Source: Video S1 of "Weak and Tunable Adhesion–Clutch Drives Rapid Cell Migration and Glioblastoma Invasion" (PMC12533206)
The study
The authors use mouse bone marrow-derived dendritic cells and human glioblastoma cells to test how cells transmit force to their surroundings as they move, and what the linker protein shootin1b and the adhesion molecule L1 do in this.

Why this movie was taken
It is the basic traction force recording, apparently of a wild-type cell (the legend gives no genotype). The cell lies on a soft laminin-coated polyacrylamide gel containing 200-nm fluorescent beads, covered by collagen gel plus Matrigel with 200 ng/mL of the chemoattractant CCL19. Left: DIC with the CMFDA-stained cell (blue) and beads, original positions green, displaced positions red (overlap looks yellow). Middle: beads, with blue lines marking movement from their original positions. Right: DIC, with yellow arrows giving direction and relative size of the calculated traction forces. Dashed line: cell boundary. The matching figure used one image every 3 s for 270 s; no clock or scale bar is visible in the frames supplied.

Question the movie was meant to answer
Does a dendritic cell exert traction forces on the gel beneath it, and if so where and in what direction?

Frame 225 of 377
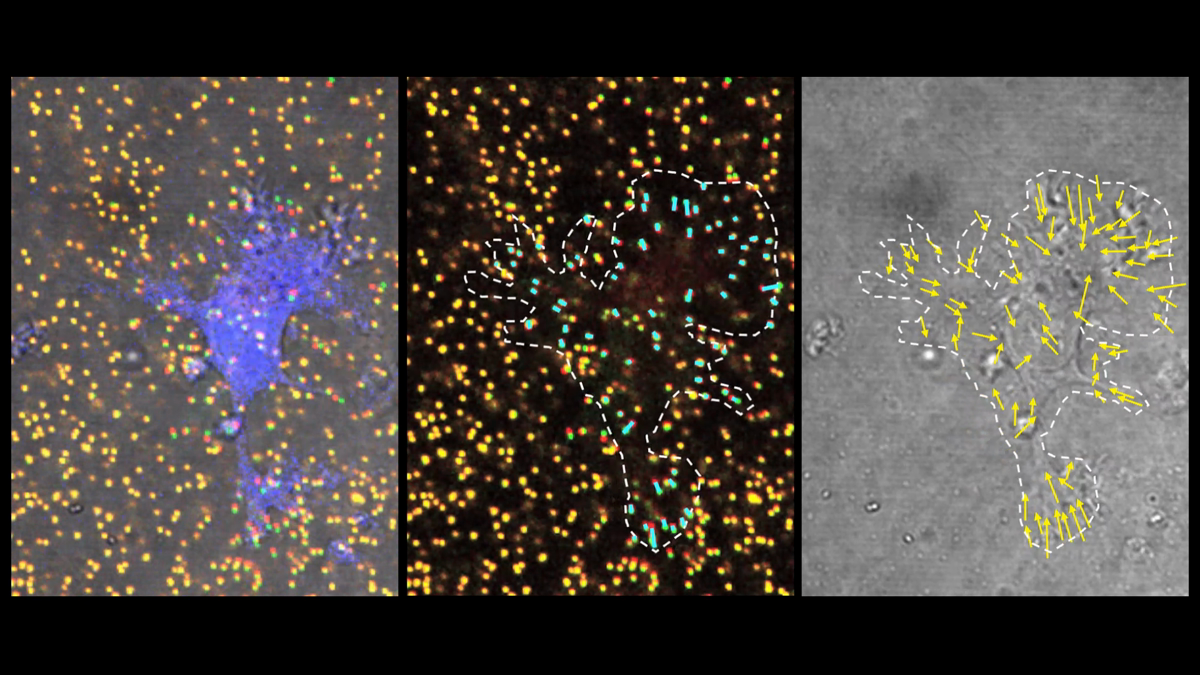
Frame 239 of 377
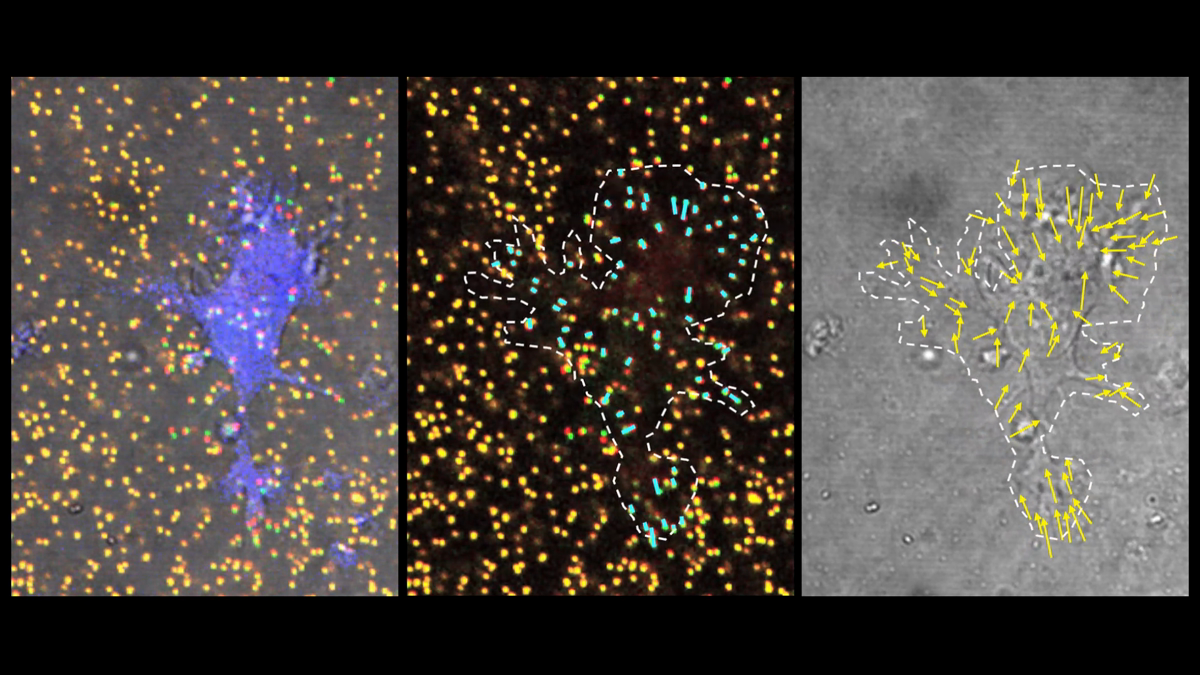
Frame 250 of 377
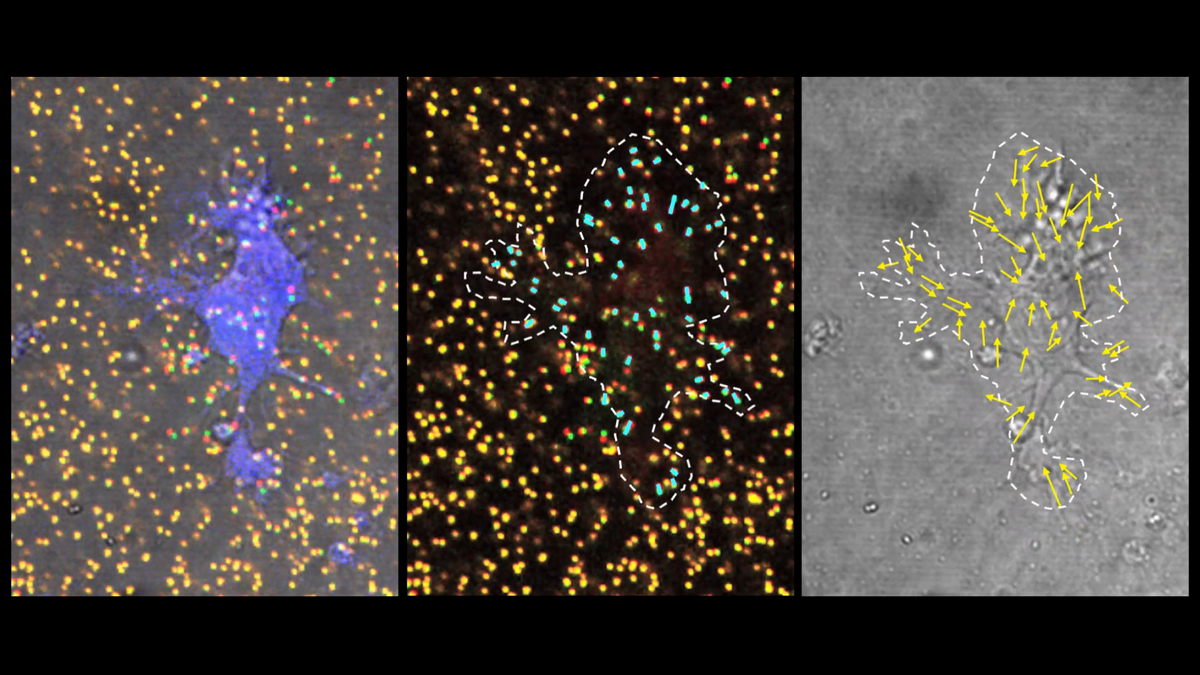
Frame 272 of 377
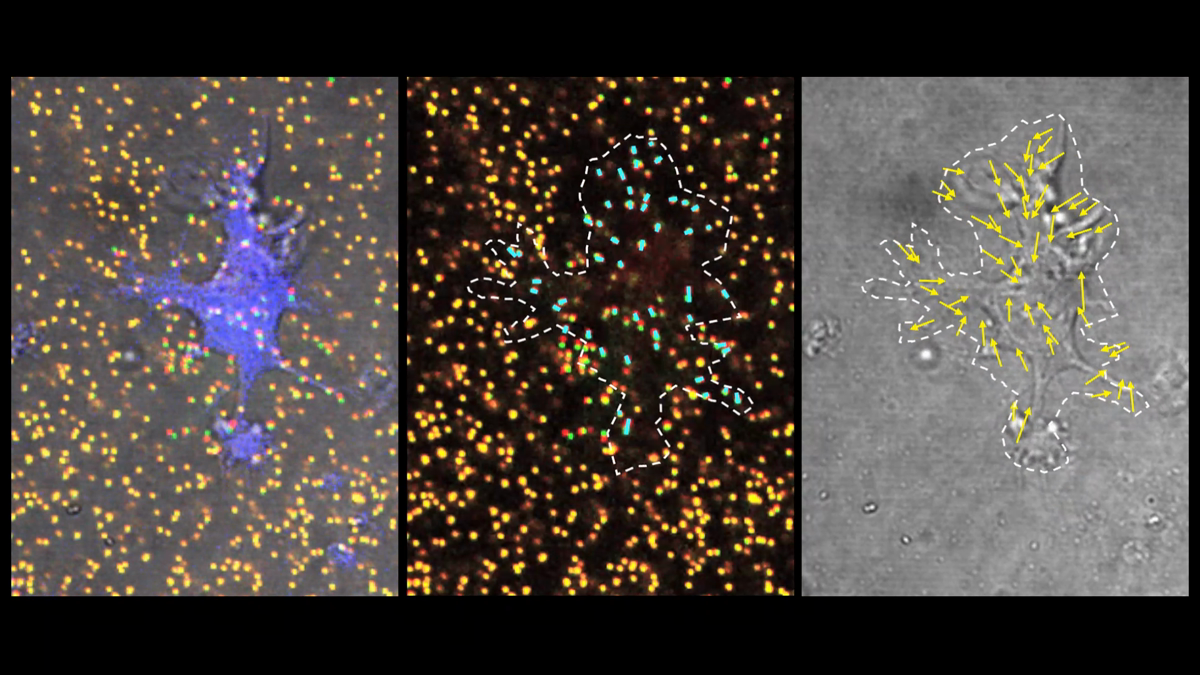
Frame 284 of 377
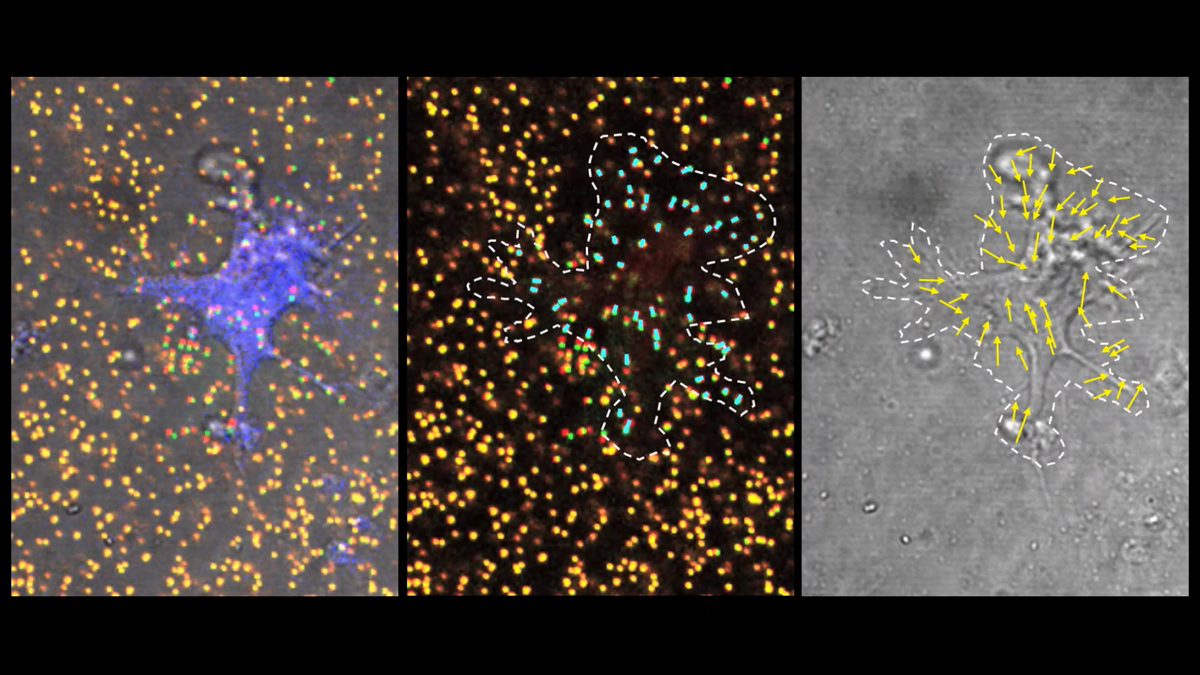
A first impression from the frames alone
Gel outside the traced cell becomes more deformed after the cell withdraws. Seen: a cluster of beads left of the body is outside the boundary after the flank withdraws. Their original and displaced positions separate more clearly in the last quarter of the movie than at 225, while distant beads still overlap. Established: slow or incomplete gel recovery would leave displacement constant or falling, not rising. Inference: either strain spreads from the contracting body, or thin dye-free membrane still pulls there. In either case the boundary mask omits part of the rear load and could bias the front-rear force balance. The rise is fairly certain; the cause is not.

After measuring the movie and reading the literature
One bare gel patch is dragged towards cell
In one migrating immune cell, one of four patches of soft gel that the cell had left did not stay relaxed but was dragged about 0.3 micrometres towards the cell, in step with gel still under the cell, so the pull most likely spread through the gel.

What caused the movement cannot be settled here: the needed tests, a membrane label and cell detachment at the end, are absent. What can be settled is whether it happens, and how often.

It happens, once. A dendritic cell draws its left flank off a patch of very soft gel holding a cluster of beads. Dye over the patch nears background by frame 225. The cluster's top row, then within a pixel of rest, steps towards the body at frame 237 and again at 276, peaks at 4.2 px at 285 and ends at 3.5 px, near 0.3 um. All 10 tracked cluster beads outside the outline move towards the cell by over half a pixel; far windows stay within about half a pixel. The movie is frozen after about frame 303.

It is not a rule. Of four vacated patches in this cell, one rises; the abandoned tail patch returns completely to rest, one shows no steady rise and one cannot be measured reliably. The tail result also shows that the gel recovers elastically when released, so the cluster is being actively loaded.

The likeliest source is the gel under the neighbouring cell body. Separate windows there follow the cluster's course (r about 0.9), though their step-by-step agreement is moderate (0.43-0.47); the front does not follow it. Movement is largest beneath the body and fades outward. Forces allowed only inside the outline and the former tail predict about 60% of the movement of beads left out of the fit, an error above the median of other edge patches but within their spread; allowing outside forces predicts no better. An earlier inversion fared worse. I put elastic spread at 75%. An invisible attached film remains possible: a bleb lingers by the cluster until the second step, and dye in the top-row window is slightly above background later, though the whole cluster reaches background and DIC texture falls.

The outline does exclude these beads from the paper's average. Whether that omits a real rear load or biases the force balance is untested.

No other opened movie tests the withdrawal. Displaced gel outside the cell appears in both independent control recordings and is small in the weak cells, one cell each.

Fig 1B prints the cluster without comment; Fig 6G-H has the same display; Fig S3 could not be shown. That cell forces displace beads outside the cell, and that masks matter, is stated in PMC10719052. What is left as new is one time course in one patch.

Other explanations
1. Thin unstained membrane or retraction fibres still attached at the cluster (about 17%). For: a bleb-like body sits at the cluster's right edge until about frame 273 and moves off at the second step; dye in the top-row window, -19 at frame 225, is slightly higher at -5 to -13 during 254-303, background about -16, which may be part of the window being in or near the cell or red-green overlay effects; inside-only forces underpredict. With outside force allowed, 4.4% of total absolute force falls on the cluster (28 of 1292 nodes), but such fits spread force outward anyway. Against: dye over the whole cluster ends at background, -18.7 against -16.7, and DIC texture falls from 24.6 to 16.3 while displacement stays high. Neither excludes a film too thin to see.
2. Pull through the overlying collagen and Matrigel (about 4%): not testable, that gel is unlabelled.
3. Slow or plastic recovery as the cause of the rise (about 2%): predicts constant or falling displacement; the cluster reverses and rises and the tail patch recovers fully.
4. Drift, focus or display (about 2%): far beads are still. Some red beads have no green partner, so focus differs from the reference, but this would not give a step shared with gel under the cell.
On the mask: arrows and bead lines are drawn inside the outline and Methods average vectors under the cell. Outside beads are therefore not in the average. That a rear load is missed, or the front-rear balance biased, is untested: no force balance in pascals was calculated.

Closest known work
PMC10719052 (opened; Bayesian traction force estimation, shares author Inagaki): nearest. Says that forces in the cell displace beads outside it, that ignoring outside beads would at least underestimate force, and that ridge and lasso fits place force outside the cell, including behind a Dictyostelium cell. Left as new: only one time course at one vacated dendritic-cell flank.
PMC5325618 (opened): unconstrained fits assign stress outside adhesions; constraining helps but needs the contact location. Simulation.
PMC4046928 (not opened; abstract): traction for several cells.
PMC12533206: the source.
Six searches gave no dedicated report of rising displacement at a vacated dendritic-cell flank.

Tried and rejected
Single-bead tracking as the main measure: crowded beads swap and mix with static offsets; used only for the bead count and gradient. The first inside-cell window overlapped the cluster window; replaced by separate windows, which weakened the step correlation from 0.70 to 0.43-0.47. Automatic outlines for frames 225, 265 and 285 failed; outlines for S4 and the S3 wild-type cell failed or were fragments, so fixed windows were used. The first inversion was overfitted inside (residual 0.07 px) and mixed with static offsets; the change in displacement with held-out patches replaced it. The single outline from frame 310 was used for the inversion. My earlier statement that the reader's mask concern is unsupported was too strong: it is untested.

